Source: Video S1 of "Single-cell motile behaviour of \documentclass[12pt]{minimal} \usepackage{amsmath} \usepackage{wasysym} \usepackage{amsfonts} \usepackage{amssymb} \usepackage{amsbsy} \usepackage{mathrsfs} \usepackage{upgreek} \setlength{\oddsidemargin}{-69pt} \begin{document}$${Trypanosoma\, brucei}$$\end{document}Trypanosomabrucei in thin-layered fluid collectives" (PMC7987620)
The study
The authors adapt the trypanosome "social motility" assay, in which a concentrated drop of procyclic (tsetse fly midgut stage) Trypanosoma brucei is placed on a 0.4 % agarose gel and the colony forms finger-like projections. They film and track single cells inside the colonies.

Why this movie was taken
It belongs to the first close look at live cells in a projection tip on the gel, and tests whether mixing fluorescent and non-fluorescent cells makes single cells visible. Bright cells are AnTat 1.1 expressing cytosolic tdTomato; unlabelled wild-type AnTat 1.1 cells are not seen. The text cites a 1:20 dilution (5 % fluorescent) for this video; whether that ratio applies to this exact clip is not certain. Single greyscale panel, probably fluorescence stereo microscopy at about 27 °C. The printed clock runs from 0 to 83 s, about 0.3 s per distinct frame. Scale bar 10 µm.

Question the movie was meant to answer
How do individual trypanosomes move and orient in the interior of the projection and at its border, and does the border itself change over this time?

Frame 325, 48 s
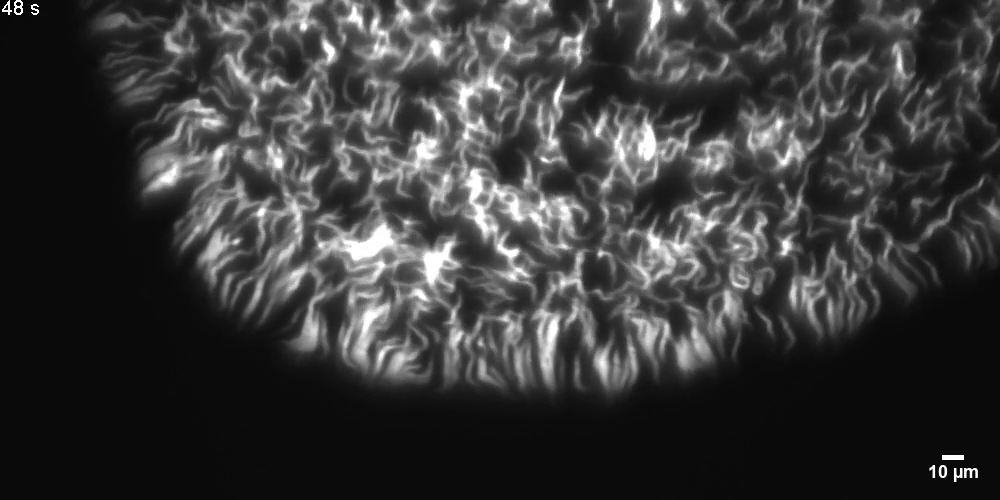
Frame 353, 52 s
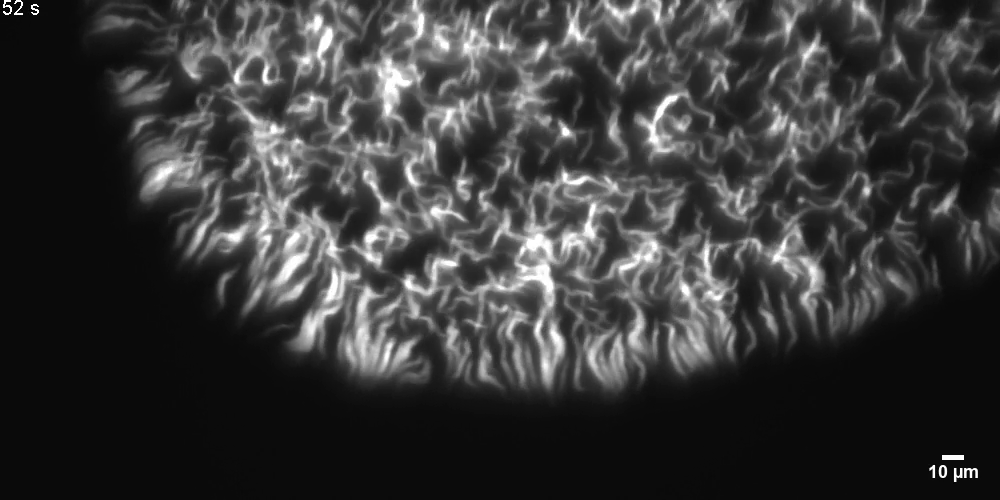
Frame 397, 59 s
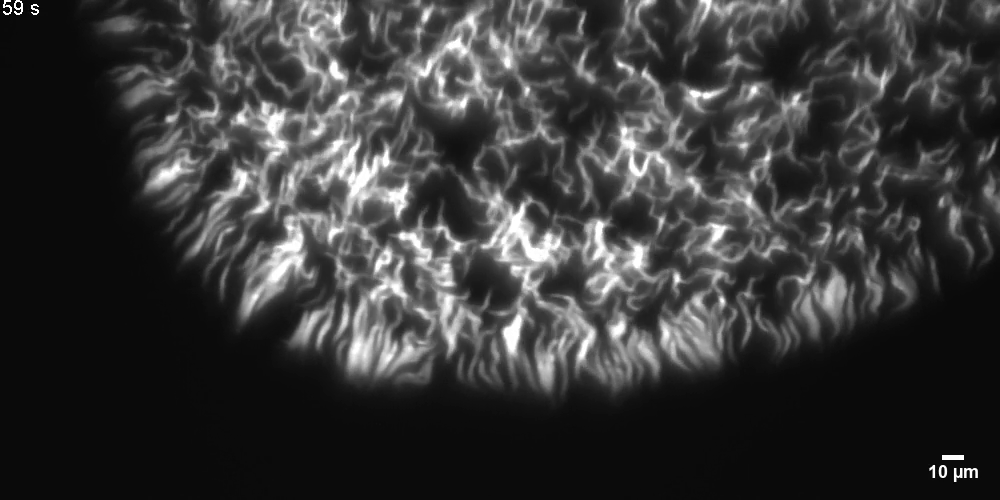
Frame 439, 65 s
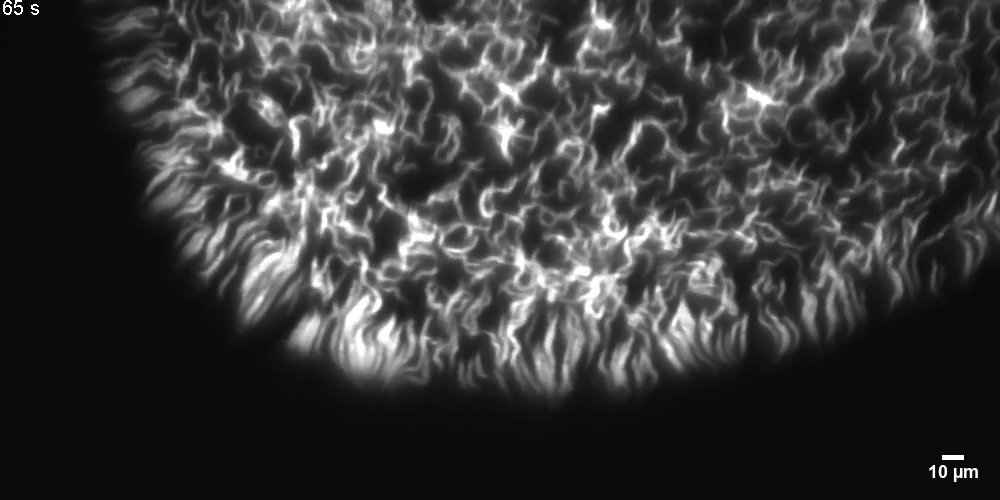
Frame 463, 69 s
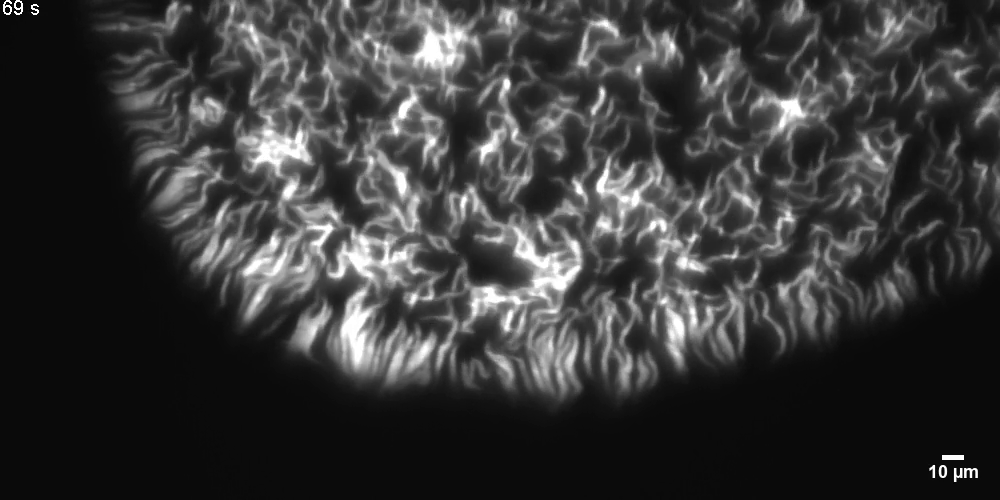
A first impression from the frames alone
One bright cluster or cell may persist for about 29 s and drift along the colony, changing between clump, arc, ring and rod. Seen: bright features in the same track appear as a compact clump at 47-48 s, a slender core at 49 s, an arc at 52 s, a clump at 57 s, a ring near 64 s, a clump at 65-69 s and an elongated body at 73-76 s. Each lies slightly further right than the last, over roughly 100 µm in total. My notes treated them as several separate clumps and rings. Inference: if this is one object, then not all interior clumps are random jams. It could be a cohesive pair or cluster, a cell late in division with two flagella, or one very bright cell. Its net drift of a few µm per second, with repeated folding and opening, contrasts with neighbours that become unmatchable within about 5 s. The link between 57 and 64 s is the weakest, and identity is inferred from frames seconds apart.

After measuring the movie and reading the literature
A bright body persists in a trypanosome crowd
In one movie, one bright bendable body can be followed through a crowded trypanosome colony for about 20 seconds, and probably for 28, while some clumps and rings around it are neighbours that come and go.

The question was whether bright features at seven moments belong to one object. The tests that speak against come first. A peak tracker splits the object into 16 pieces, none longer than 39 frames, so it is no outlier among 7384 interior tracks. An overlap tracker links frames 320 to 486, but 160 of 1016 seeds, many of them repeats of the same bodies, also last 60 frames or more. At 466-475 that tracker takes a wrong branch by my reading: bright beads come out of a star-shaped clump on the right while the left part fades. This, not the 57-64 s gap, is the weak link.

By eye, frame by frame, 1 of 1 body examined keeps a bright core from 47 s to about 81 s, and six seeds between frames 320 and 462 join the same chain. The 57-64 s step is clear: rod, inverted V, flat body with two spots, arc. I put identity at about 0.85 for frames 320-460 and 0.75 for the whole 28 s. It moves about 70 µm in 21 s, or 98 µm in 28.5 s by hand-placed points, with no evident local image shift. The speed, 3.3-3.4 µm/s, is ordinary for this assay.

The shapes have two sources. Rod, V and arc are the core. The clump at 47 s and the ring near 64 s are core plus neighbours, and the surrounding disc total swings from 99k to 274k. That swing would count against a sealed cluster, but clipping in every frame prevents a firm test.

What the body is remains untested. A strongly labelled single cell, dividing or not, is the best guess (0.45). Two cells together (0.25) are a serious rival: the body is repeatedly beaded, and in Video S3 two ordinary cells met, looked like one bright blob and then an arc, and parted. Flagella-fused pairs lasting minutes to hours are known. A swap between bodies has 0.2. Whether bending is active or imposed by neighbours is not shown.

Two of three other bright interior tracks viewed also look persistent, so this body is probably not unique. No rate is claimed. S2 and S3 cannot test repetition.

The paper follows sparse single cells through the interior but does not mention such bodies or clumps; its Fig. 2 shows bright interior patches without comment. What is left as new is small: at high labelling density one bright body can be followed, and some clumps form around it, so they should not all be counted as independent jams.

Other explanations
1. Two cells together, attached (for example flagella-fused) or just travelling side by side: 0.25. For: beads; the S3 pair; fused procyclic pairs exist, stay together 1-2 min to over 7 h and swim. Against: never seen to part; width not larger, but blur-limited.
2. Identity swap between bright bodies: 0.2. For: tracker branch error and beads emerging at 466-475; dense merges at 312-325 and 429-435; the trackers do not rate this body exceptional. Against: beads are already present at 450-456, before the jam, so a beaded body passing through it fits.
3. Lasting cluster of several cells: 0.05. Against: core often a lone rod; disc total not conserved.
4. Damaged or passive cell pushed by neighbours: 0.05. For: beaded look, bending may be imposed. Against: about 98 µm mostly one way. Active beating was not tested.
5. Dividing cell: inside the 0.45, not separable here.
6. Repeated or spliced frames: excluded. Clipping is real and limits every mass argument.

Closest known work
Nearest: PMC7987620 (opened, source). Same assay; single cells followed through the interior for up to 15 min at similar speeds. Left as new: only that a bright body can be followed at this high labelled density and that some clumps and rings form around it.
PMC4870996 (opened, passages): flagella-fused procyclic pairs, about 1% double-positive, motile, lasting minutes to hours; culture and two colours, not gel.
PMC11796343 (opened, passages): permanent marker of such fusion in the fly.
PMC5570225 (opened, passages): cells join and leave clusters in fly tissue; no persistent bright core.
PMC3116898 (opened, passages): wider cells, probably starting division, swim more directionally; no crowd.
PMC4159584 (opened, passages): division described in live cells and by SEM; no crowd motility.

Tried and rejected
First point tracker gave no output, redone at half resolution. Whole-field longest tracks are mostly parked border cells, so masked. Tracker lifetime as proof of rarity: rejected, this body is not an outlier. Disc maximum as proof of identity: rejected, neighbours contribute. Constant total brightness: failed (CV 22%), confounded by crowding and clipping. Width as proof of one cell: uninformative. Extension to frame 1 by overlap tracking: not claimed, passes dense merges at 221-245 and 276-296. Earlier statement that S3 holds no lasting bright body: withdrawn, most of its bright detections were not viewed. Paper word search: failed its own control. Body at (600,90), frames 418-556: ambiguous near 495-525.

